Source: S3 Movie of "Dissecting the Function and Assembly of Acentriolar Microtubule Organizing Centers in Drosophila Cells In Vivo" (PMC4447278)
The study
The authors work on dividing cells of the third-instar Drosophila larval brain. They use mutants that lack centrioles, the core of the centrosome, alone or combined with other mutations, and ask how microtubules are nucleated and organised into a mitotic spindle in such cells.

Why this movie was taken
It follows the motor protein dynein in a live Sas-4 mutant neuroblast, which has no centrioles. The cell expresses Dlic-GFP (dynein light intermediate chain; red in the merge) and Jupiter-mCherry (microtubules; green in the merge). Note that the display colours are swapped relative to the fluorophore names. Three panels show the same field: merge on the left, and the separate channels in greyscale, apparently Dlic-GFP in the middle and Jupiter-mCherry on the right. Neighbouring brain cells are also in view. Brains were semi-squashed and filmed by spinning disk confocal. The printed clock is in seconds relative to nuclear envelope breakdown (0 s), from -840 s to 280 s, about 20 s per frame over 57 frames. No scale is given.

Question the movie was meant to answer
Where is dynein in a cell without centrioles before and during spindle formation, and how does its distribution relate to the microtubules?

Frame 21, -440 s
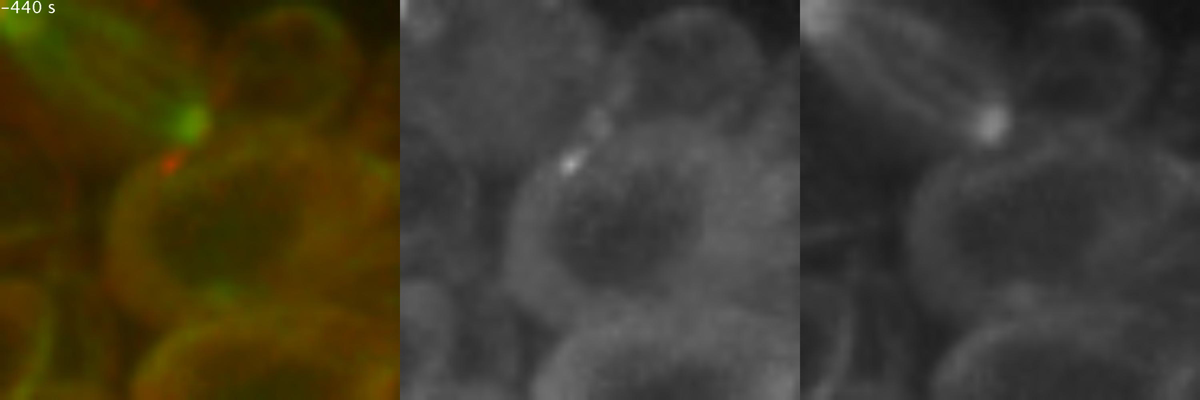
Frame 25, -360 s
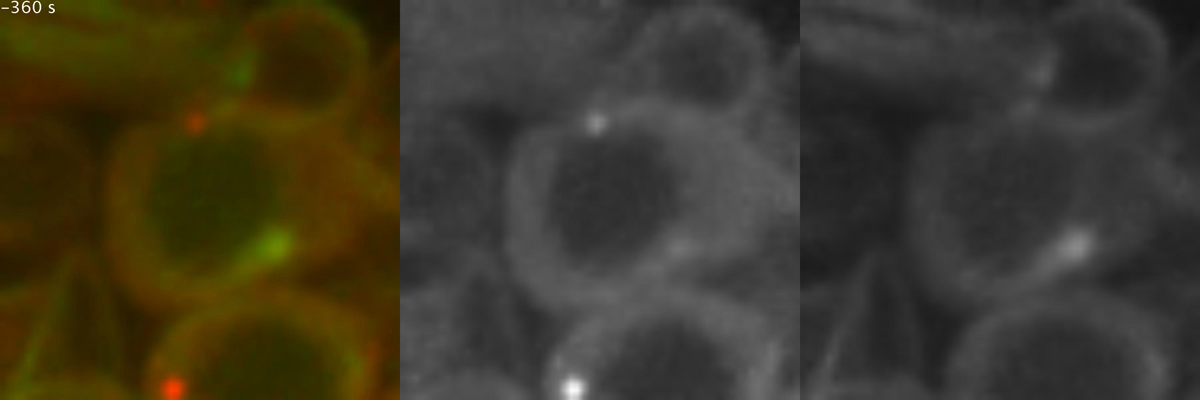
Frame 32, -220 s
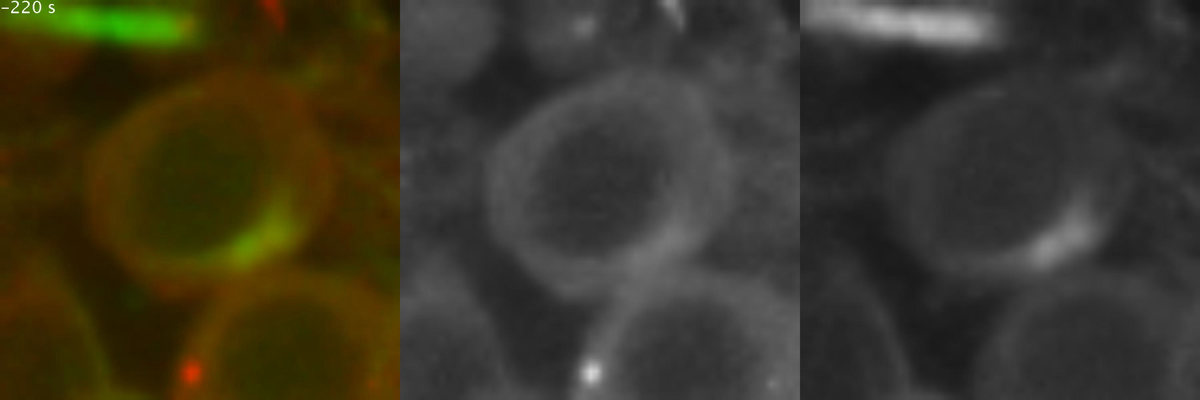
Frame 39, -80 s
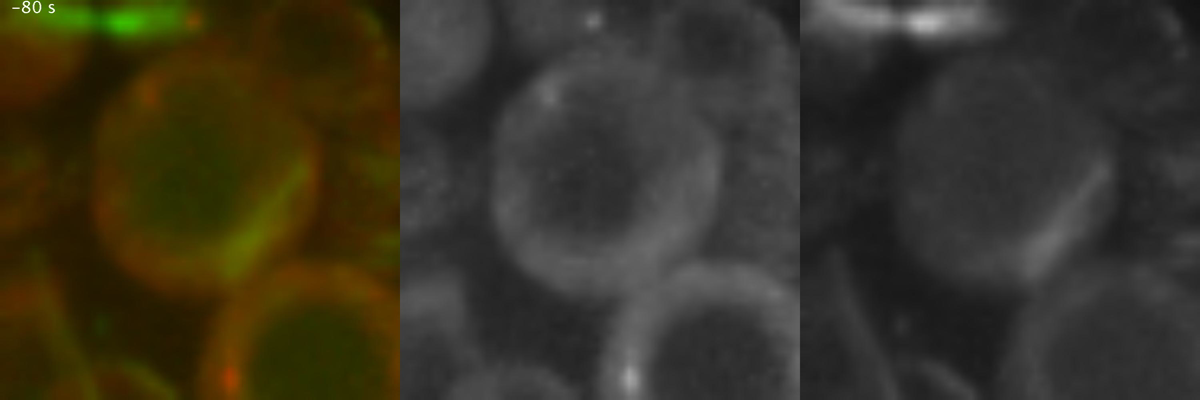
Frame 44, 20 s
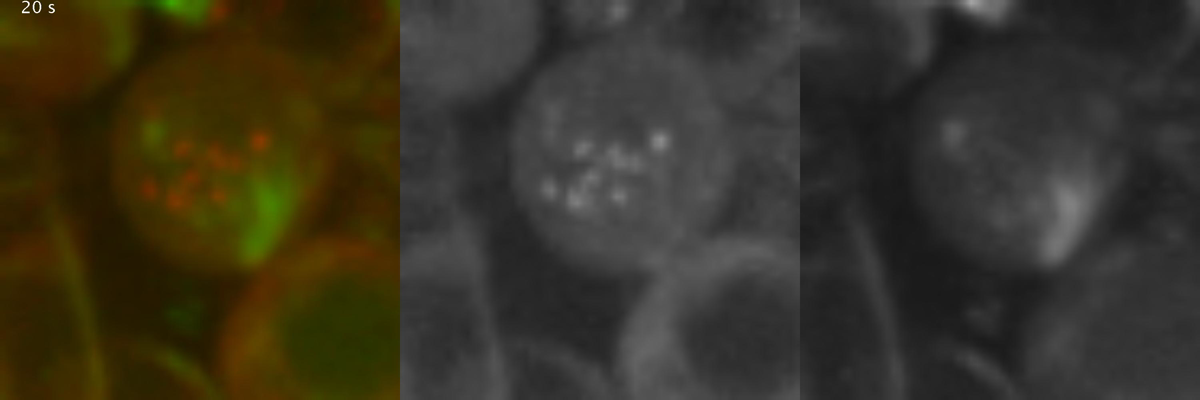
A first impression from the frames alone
A microtubule-poor dynein body appears to mark the site of the second pole minutes before Jupiter gathers there. Seen: a compact Dlic-GFP focus sits on this rim from about -520 s without a Jupiter partner. It fades near -240 s, and a focus is visible again on the same sector from -140 s. Jupiter appears there at about -40 s and sharpens at -20 s, and by 40-80 s bundles link this spot to the dominant fan. Inference: the body may be a dormant acentriolar seed (minus-end or pericentriolar-material remnant) that starts to organise microtubules only near mitotic entry. If so, the second pole forms at a pre-marked site and not at random. The dominant array behaves the other way, with microtubules first and only diffuse dynein. That suggests two routes to a pole in one cell. Continuity is uncertain because of the gap and because at -440 to -400 s the focus almost touches the neighbour's anaphase pole.

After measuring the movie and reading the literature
Dynein spot precedes microtubules at the second pole
In the one fly brain cell without centrioles that could be followed, a small spot of the motor dynein sits beside the nucleus opposite the first microtubule array about 80 seconds before microtubules gather strongly there and become the second spindle pole; whether it is the same spot seen many minutes earlier cannot be shown.

The tests that would decide this (full z-tracking, a PCM marker with dynein, many cells, ablation) cannot be run here, and the claim rests on one cell.

Sas-4 cells lack centrioles; the paper shows that about half build clumps of centrosome material (aMTOCs) that can nucleate microtubules. The first reader saw a dynein spot that seemed to mark the second pole before microtubules arrived.

The late part holds. A compact Dlic focus is the strongest spot on the nuclear rim in 19 of 19 frames where a body is visible. From -140 to -40 s it lies 163-171 degrees from the dominant array. Jupiter there is weakly raised from -140 s and exceeds every sham angle in 3 of 3 frames from -60 to -20 s. That Jupiter spot joins the main fan and becomes the left pole. So dynein leads strong microtubule gathering by about 80 s, but the spot was already not microtubule-free. The channels coincide at -40 s yet the main peaks lie 21-23 px apart at -60 and -20 s.

The 'minutes before' part is unproven. A focus without a Jupiter partner exists from the first frame, but vanishes from -580 to -540 s and from -260 to -160 s. Its image angle fits the later pole, while its angle to the fan scatters widely. Continuity is about even odds. It is unlikely to be the neighbour's pole.

The best explanation is an aMTOC carrying dynein, as the authors saw in fixed cells. In one S1 cell a Cnn focus also precedes microtubules by about two minutes, at the first array. Seeding or causation is untested: dynein may ride faint microtubules. In the one asl cell filmed, of a genotype reported to lack aMTOCs, a second pole forms with no earlier spot at it, and spindle timing does not differ between the mutants. A body is therefore not required for a pole. The lower neighbour has a similar dynein body but leaves view.

The paper reports aMTOCs before breakdown and dynein on them, but not this opposite-side body or the contrast with the array, which shows no compact dynein in 14 of 14 frames. Fig 7E seems to show this cell with the spot unmarked. Wild-type neuroblasts have a similar timetable, one active centrosome and a silent sibling that matures opposite in prophase.

Verdict: real in one cell, interpretation partly supported, a new case of a known kind. Imaging Cnn with dynein through full depth in many Sas-4 cells would settle it.

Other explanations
1. Early and late foci are different bodies, so only the 80 s lead is real: about 0.45. For: two dropouts, scatter of 131-210 deg against the fan. Against: early image angle 113 +/- 12 deg, within 19 deg of the late Jupiter spot in 7 of 7 frames, and no second body on the rim; the cell could have rotated, so this is weak.
2. Chance overlap of a dynein spot and a microtubule spot: about 0.12. For: one cell; a body within 30 deg of opposite the fan arises by chance about 1 time in 6 (inference); 21-23 px offsets in two frames. Against: no sham angle as high in 3 of 3 frames from -60 to -20 s.
3. Focus belongs to the neighbour's anaphase pole: about 0.1. For: near-contact at -440 to -400 s. Against: separate from that pole at -440 s, and still on this nucleus at -300 s after the neighbour's spindle has moved off.
4. Dynein is carried there by faint microtubules, so it is a passenger and not a seed: about 0.3. For: Jupiter already 2-3 times the sham median at -140 s. Not excluded.
5. Residual centriole: about 0.05. Against: no Ana1, and EM cited by the paper.
(Rivals 1 and 4 can hold together with the best explanation.)

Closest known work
Nearest: PMC4447278 (source, opened). Same mutant; PCM focus, then microtubules, then pole. Differs: Cnn, not dynein; the filmed example is the first array.
PMC7433902 (opened): wild-type neuroblasts keep one active interphase MTOC; the sibling centrosome is inactive and matures near the opposite cortex in prophase. Same timetable. Differs: centrioles present, dynein not followed, first MTOC active through interphase (here no clear array before about -420 s).
PMC9307276 (opened): RPE1 cells without centrioles form a compact interphase MTOC by dynein transport and PCM self-clustering. Differs: AKAP450 and CAMSAP2 also removed; no silent phase or second pole.
PMC4501430 (abstract only): dynein fragments acentriolar MTOCs in mouse oocytes.
Left as new: in one acentriolar cell, a dynein focus at the future second pole about 80 s before strong microtubule gathering, while the first array has no compact dynein focus.

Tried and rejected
Bleed-through: the brightest Dlic foci have no Jupiter counterpart.
Repeated frames: none.
Start at -520 s: wrong, present at -840 s.
'Microtubules absent until -40 s': wrong, raised weakly from -140 s and strongly from -60 s.
Lower neighbour as second case: bright microtubule-poor Dlic body (mostly amplitude 28-81 from -380 to -40 s; Jupiter at most 4.1), lost from view before its kinetochore dots at about 120 s. An array later forms in roughly the same left sector, but the cell is cut by the frame edge; 0 of 1 usable.
Peak-picking after -20 s picks kinetochores or a neighbour's edge and was not used; in S1 some picks jump to other foci and were not used.
Dlic at the Jupiter spot falls towards background after breakdown and is only weak at the left pole later, so a continuous dynein-marked pole is not shown.
asl S2: second pole without a pre-breakdown spot at it.
Not run, no data: z-tracking, PCM marker with dynein, many cells, ablation.

